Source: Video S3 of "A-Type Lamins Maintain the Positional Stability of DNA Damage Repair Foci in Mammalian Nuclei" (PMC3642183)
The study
The authors ask how A-type lamins, filament proteins that form a meshwork at the nuclear membrane and inside the nucleus, behave after DNA damage, using live imaging, photobleaching and protein interaction assays in human and mouse cells.

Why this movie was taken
It follows a lamin and a DNA repair factor together in living human U2OS cells during damage induction. The cells stably express GFP-lamin A (green; lamin A, including the lamina at the nuclear membrane) and dsRed-53BP1TD (red; the mTudor domain of the repair factor 53BP1, used as a marker of DNA damage sites). Cells were pre-sensitised with Hoechst and damaged with a 405 nm laser; the methods give a circle about 1 µm wide, and the matching figure one spot per cell. Single panel, both channels merged; each frame is a maximum projection of a confocal z-stack, taken at 1 min intervals. The file may contain repeated frames. The time of damage relative to the first frame and the scale are not given.

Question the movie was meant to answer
How are GFP-lamin A and dsRed-53BP1TD distributed in the nucleus over time around focal laser damage, and how do their positions compare?

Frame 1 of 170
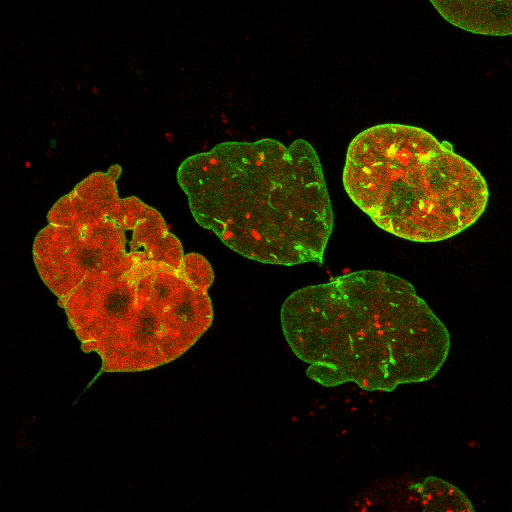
These U2OS nuclei are each enclosed by a meshwork of A-type lamins under the inner nuclear membrane, which stiffens the nucleus and helps anchor chromatin; a more mobile lamin pool also occupies the interior. GFP-lamin A reports both pools here, as a sharp rim and a fainter interior haze, while its bright internal streaks are probably folds or invaginations of the envelope. The largest nucleus is strongly lobed, with blebs, a thin lamin-lined tail and small lamin-edged gaps where cytoplasm probably passes through. Such misshapen nuclei may reflect lamin overexpression or the genome instability of this tumour line.

The 53BP1 Tudor domain reads methylated histone, chiefly H4K20me2, and from other work 53BP1 gathers at double-strand breaks within minutes, after ATM-driven signalling and histone ubiquitination. The laser will test whether lamin A gathers with it, stays put or is displaced.

At present 53BP1TD is mostly diffuse in the lobed nucleus and weak in the dark, round regions that are probably nucleoli, so most of it is not held at breaks. The other nuclei carry scattered clusters, which could be spontaneous damage or reporter aggregates; dsRed puncta outside nuclei favour some aggregation. No single focus stands out as a laser site, and whether damage has already been delivered cannot be told.

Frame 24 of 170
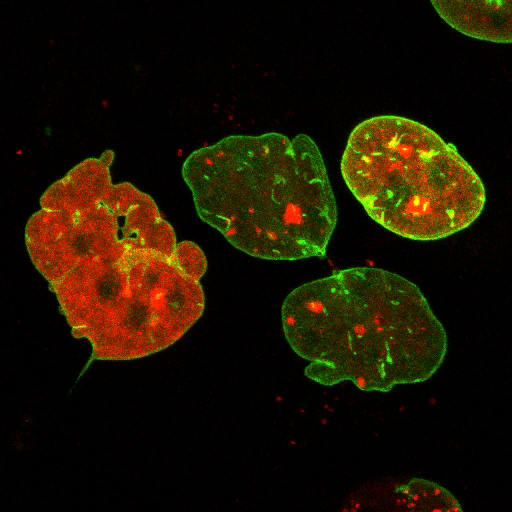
The four central nuclei are now building 53BP1 domains on damaged chromatin, one dominant focus in each. Growth is fastest at the start: the centre and lower nuclei show their foci by frame 5 (about 2 min, since images repeat in the file) and pass half of their present area by about frame 8, then grow more slowly. In the lobed and rightmost nuclei a large diffuse pool hides the first minutes, and the foci stand out only from about frames 10 to 15. One new site per nucleus, nearly in step, points to the laser spots, so damage probably came close to the first frame. In other work this build-up follows ATM signalling and histone ubiquitination, which mark nearby chromatin for 53BP1 (PMC7666136).

Lamin A does not visibly follow: the rim, folds and internal streaks persist, with no new accumulation or clearing. The focus in the centre nucleus holds only one small lamin spot at its edge, whereas those in the other three overlap lamin-rich spots or streaks, some already present in the first frame. Projection could stack separate structures, so contact is unproven.

The lower nucleus also enlarges a few smaller foci, perhaps spontaneous damage gathering more reporter.

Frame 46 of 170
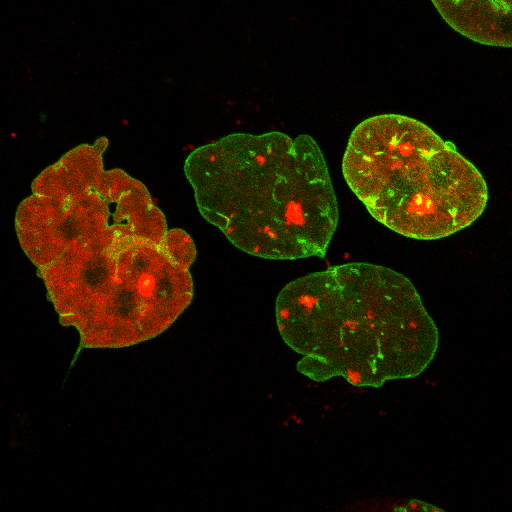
The 53BP1 domains keep growing, but more slowly, probably as reporter binding and release approach balance. From frame 24 to 46 (about 13 min) the laser foci widen by only some 5 to 15% in area. In the lobed nucleus the focus stays between the same nucleoli and stands out better, partly because the diffuse 53BP1TD pool dims. All four nuclei lose about the same 12 to 14% of that pool, whether it is large or small, which fits bleaching better than transfer of reporter to the break.

Lamin A still shows no broad recruitment or clearing. In the lobed nucleus and the one farthest right, 53BP1TD surrounds small lamin-rich structures that persist inside the focus. This repeated arrangement fits damaged chromatin packed around a lamin structure, perhaps an invagination, though projection could still stack them.

The lobed and lower nuclei shift while their neighbours barely move, so their cells are probably moving; their laser foci travel with them, keeping their place among nucleoli and lamin streaks. Minor sites also change: the lower nucleus's focus near its bleb about doubles in area, its central ring-like focus becomes irregular, and a minor focus near the centre nucleus's upper notch builds up after about frame 30.

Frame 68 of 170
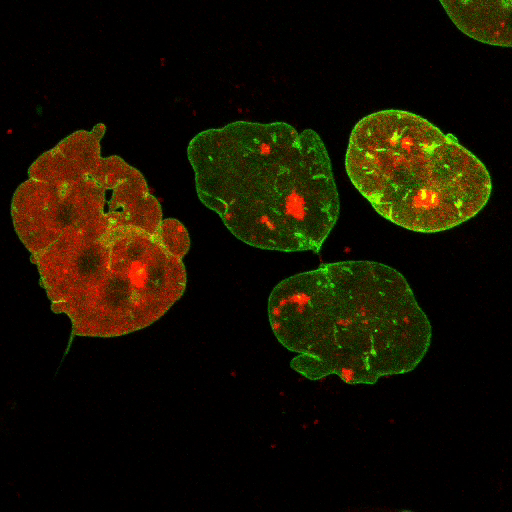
The 53BP1 domains are now mostly stable, which suggests that repair at the laser sites is unfinished and that reporter binding and release nearly balance. The main exception is the lower nucleus, where 53BP1TD gradually extends from the dominant focus toward smaller foci by the lamina until they form a beaded arc. Those foci keep roughly their spacing as the nucleus drifts, so the gap is filling rather than closing. Reporter may be binding more chromatin between them, or a chromatin strand may be shifting or rotating into view.

In the centre nucleus, two small peripheral foci fade while the one near the upper notch grows, so minor sites turn over independently of the laser focus; they may resolve, or lose reporter for other reasons.

Lamin A again shows no recruitment or clearing. In the rightmost nucleus, the two short lamin bars inside the focus were already there in the first frame and remain embedded with little change in shape, as expected for a pre-existing structure rather than newly gathered lamin.

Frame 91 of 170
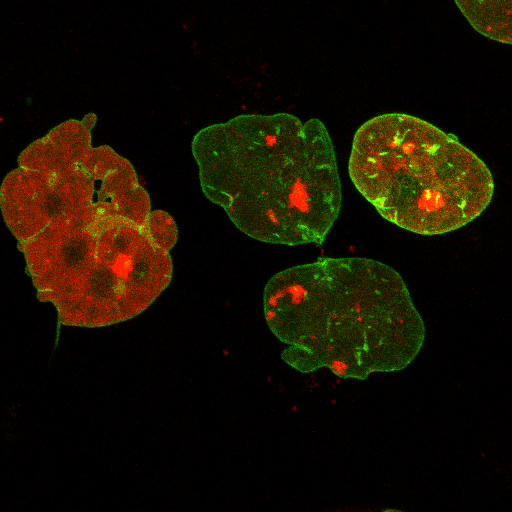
The 53BP1 domains persist but are still being reshaped, so the damaged chromatin stays marked while its packing or the reporter's spread across it changes. In the lobed nucleus, the focus rounds into a blockier mass at nearly constant area beside the same nucleoli, while the centre nucleus's laser focus enlarges by about a tenth and stretches into a tapered wedge. Local chromatin movement or rotation of the domain could explain both changes of shape; the centre focus may also gain reporter. In other work, loose 53BP1 foci change shape dynamically (PMC12461648).

In the lower nucleus, the beads nearest the main focus join into a thicker band, leaving one bead separate by the lamina, which supports filling or clustering of neighbouring domains. Its central irregular focus largely fades, as does the centre nucleus's small focus by the lamina fold. Not all minor sites are lost, however: the foci near the lower nucleus's bleb and the centre nucleus's upper notch remain strong.

Lamin A keeps its rim, folds and streaks even as the lobed nucleus drifts away. In the rightmost nucleus, 53BP1TD still surrounds the lamin bars, so this association is long-lived although lamin A is not visibly recruited.

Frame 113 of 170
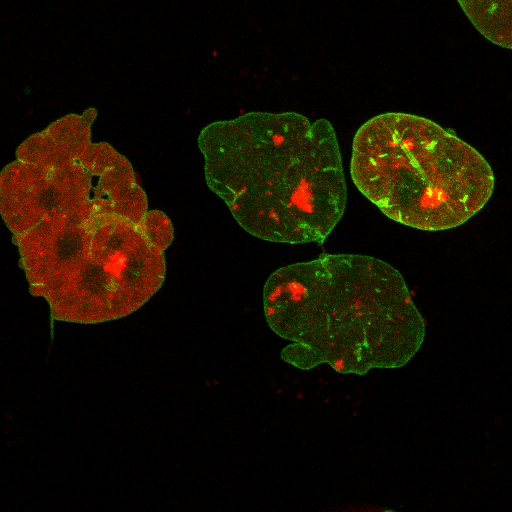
The nuclear envelope of the rightmost nucleus is now probably folding inward. Within about 2 min (frames 91 to 94), a straight double band of lamin A appears across the nucleus, from near a minor 53BP1 focus to the laser focus, with a thinner line running on toward the far rim. It then persists to frame 113 with small fluctuations. Paired walls fit a groove, perhaps pressed in by an actin cable, although an existing fold could have moved into the imaged stack. The other internal lamin streaks barely change as the band appears, so a shift of the whole nucleus through the stack is less likely. The abrupt onset, straight course and late appearance argue against lamin A being recruited to breaks; in projection, the groove may simply pass over or under the focus. The lamin bars inside that focus persist.

The 53BP1 laser domains endure: the centre nucleus's domain broadens into a triangle, while the lobed nucleus's stays between its nucleoli with a more irregular edge. Minor sites still turn over. The lower nucleus's focus beside its bleb shrinks, whereas small foci strengthen near the centre nucleus's lamina fold.

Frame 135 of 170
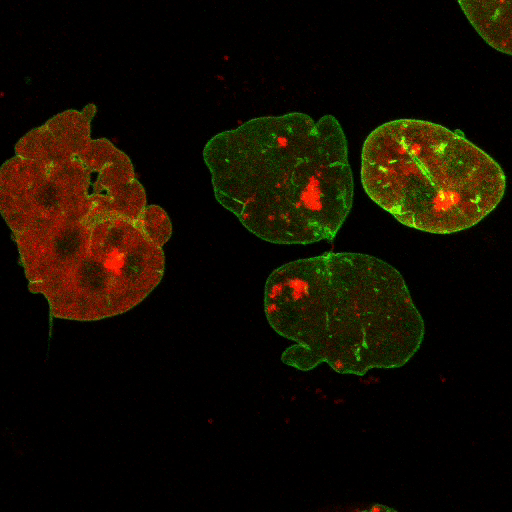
The envelope fold in the rightmost nucleus persists and becomes clearer: its lamin A walls stand out most at about frames 130 to 139, including now, apart from a single blurred image at frame 128. The fold keeps its place between the minor focus and the laser focus as the nucleus shifts away from its neighbours, so it is carried with the nucleus. Lamin bars remain embedded in 53BP1TD, again without visible recruitment.

All four laser domains persist, suggesting unfinished repair, while their edges keep remodelling: the lower nucleus's domain becomes hooked, and the centre nucleus's gains small knobs. The lower nucleus's focus beside its bleb keeps shrinking.

The centre and lower nuclei still taper toward each other at lamin-rich points, joined by a faint 53BP1TD-containing thread, even as the centre nucleus drifts. The thread has been there since the first frame, with its ends at the same two tips while the nuclei moved and turned. They may be sister nuclei tied by a chromatin bridge, but DNA is not shown here.

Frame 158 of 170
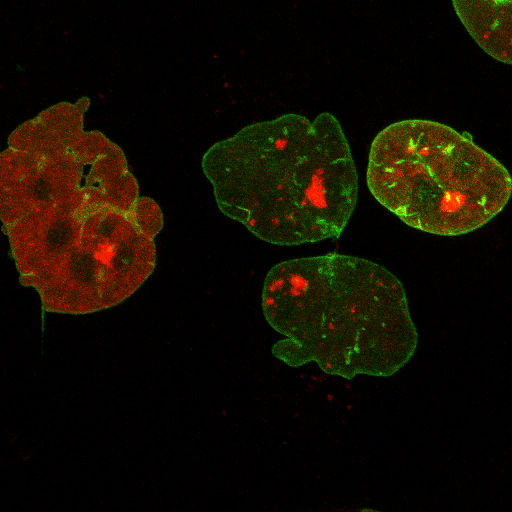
The envelope fold in the rightmost nucleus is now relaxing. Its paired lamin A walls stay sharp to about frame 139, then weaken unevenly and narrow, leaving one slender, slightly bent line by 158. A groove becoming shallower, perhaps as cytoskeletal pressure eases, would do this, as could tilting. The 53BP1 laser focus and its embedded lamin bars persist as the line weakens, so that association does not depend on the groove staying open.

In the lower nucleus, the hooked domain breaks apart between frames 140 and 146 (about 3 min) into a compact lobed mass and an elongated cluster toward the lamina, beside the bead that was already separate. 53BP1TD therefore seems to mark several damaged chromatin clusters that join and part, although rotation could alter their apparent overlap: the nucleus also turns by some 8 degrees in the image plane. The shrinking focus beside the bleb is now nearly gone, unlike the laser sites.

Lamin A still shows no recruitment or clearing at the laser foci, even as the lobed nucleus drifts on with its focus between the same nucleoli.

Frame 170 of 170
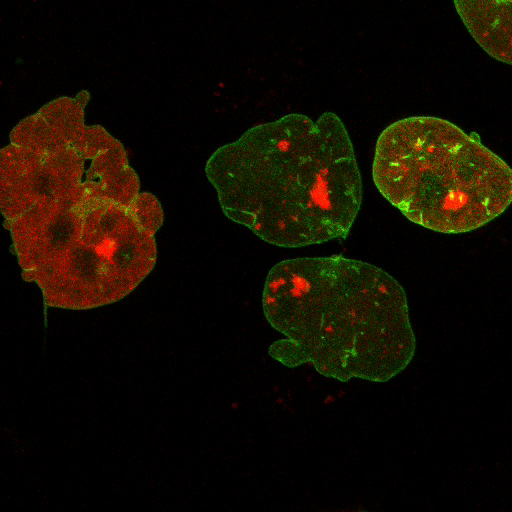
The envelope fold in the rightmost nucleus has now gone: its last lamin A line disappears within one imaging interval, between frames 158 and 159, and does not return. A groove springing open once cytoskeletal pressure eases would explain this, as would the fold leaving the imaged stack. For comparison, envelope dents made by actin-rich invadopodia in melanoma cells disappear when the invadopodia disassemble (PMC4377574). The 53BP1 focus and its embedded lamin bars are little changed across the loss, so the fold was separate from both; the bars probably belong to a more stable lamin structure.

All four laser domains persist to the end, about 98 min after the first image, which suggests that much of the damaged chromatin is still marked and repair is incomplete. In other work on U2OS cells, foci at clustered breaks likewise held for 75 min while X-ray foci declined (PMC5855741). In the lower nucleus the main mass and its two neighbours toward the lamina stay distinct, while a minor focus near the opposite lamina strengthens, so small sites still turn over.

Over the whole movie, 53BP1TD gathers and stays at damage while lamin A is neither visibly recruited nor cleared. Some foci form around or beside existing lamin structures, which is compatible with lamins helping hold damaged chromatin in place, but co-position in projection cannot show that.

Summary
In these U2OS nuclei, A-type lamins form a durable scaffold, while the 53BP1 Tudor domain is a mobile reader that accumulates on damaged chromatin. Many frames are repeated: the file holds 99 distinct images, so at 1 min intervals the movie spans about 98 min; time since damage is unknown. One dominant 53BP1TD focus appears in each of the four central nuclei within minutes. In the centre and lower nuclei, where the diffuse pool is weak, it is visible by frame 5 (2 min) and growing fastest before frame 9 (4 min). In other work, ATM signalling and histone ubiquitination drive such recruitment (PMC7666136). By frame 46 (26 min) growth has mostly slowed, but the domains keep remodelling: the lower nucleus forms a beaded arc by frame 68 (39 min) that splits into separate clusters between frames 140 and 146 (81 to 84 min). Minor foci come and go; the one beside the lower nucleus's bleb grows severalfold by frame 91 and has almost vanished by the end. The laser foci persist throughout, suggesting incomplete repair. Lamin A keeps its rim and most internal streaks, apart from a temporary envelope fold in the rightmost nucleus, as the nuclei drift. Both reporters dim overall, probably mainly through bleaching.

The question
53BP1TD concentrates at the presumed laser sites and stays there (frames 24 to 170), while lamin A keeps its existing pattern, with neither visible recruitment nor clearing. Their positions overlap only locally: the rightmost nucleus's focus encloses two lamin bars already present in frame 1 (frames 46, 91, 135, 170), whereas the centre nucleus's focus holds only a small lamin spot at its edge. The movie answers the distribution question clearly for these four nuclei, but the comparison of positions only partly. Maximum projection can stack separate structures, the laser moment is unmarked, and a small or rapidly exchanging lamin pool could escape notice. It cannot show binding, or whether lamin A holds damage in place.

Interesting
1. Paired lamin lines cross the rightmost nucleus within about 2 min (frames 91 to 94), last about 38 min, and vanish within one imaging interval (frames 158 to 159). They could be an envelope groove pressed in by actin; other lamin streaks stay in view at both switches, so a shift of the whole nucleus is less likely. I am fairly confident of a fold, but unsure of its cause; unprojected stacks with an actin label, then actin inhibition, would test it.

2. In the lower nucleus, 53BP1TD clusters link into an arc, then separate (frames 68 to 146). Damaged domains may cluster and part, or the chromatin may rotate. The shape change is clear, its mechanism uncertain; tracking tagged chromatin loci beside 53BP1 in 3D would distinguish these.

3. The centre and lower nuclei taper toward each other, with a faint 53BP1TD-containing thread between the same two tips from the first frame, fading late. This could be a chromatin bridge left from faulty division, but reporter debris is possible. My confidence is low to moderate; DNA and envelope staining, or following cells from mitosis, would test it.

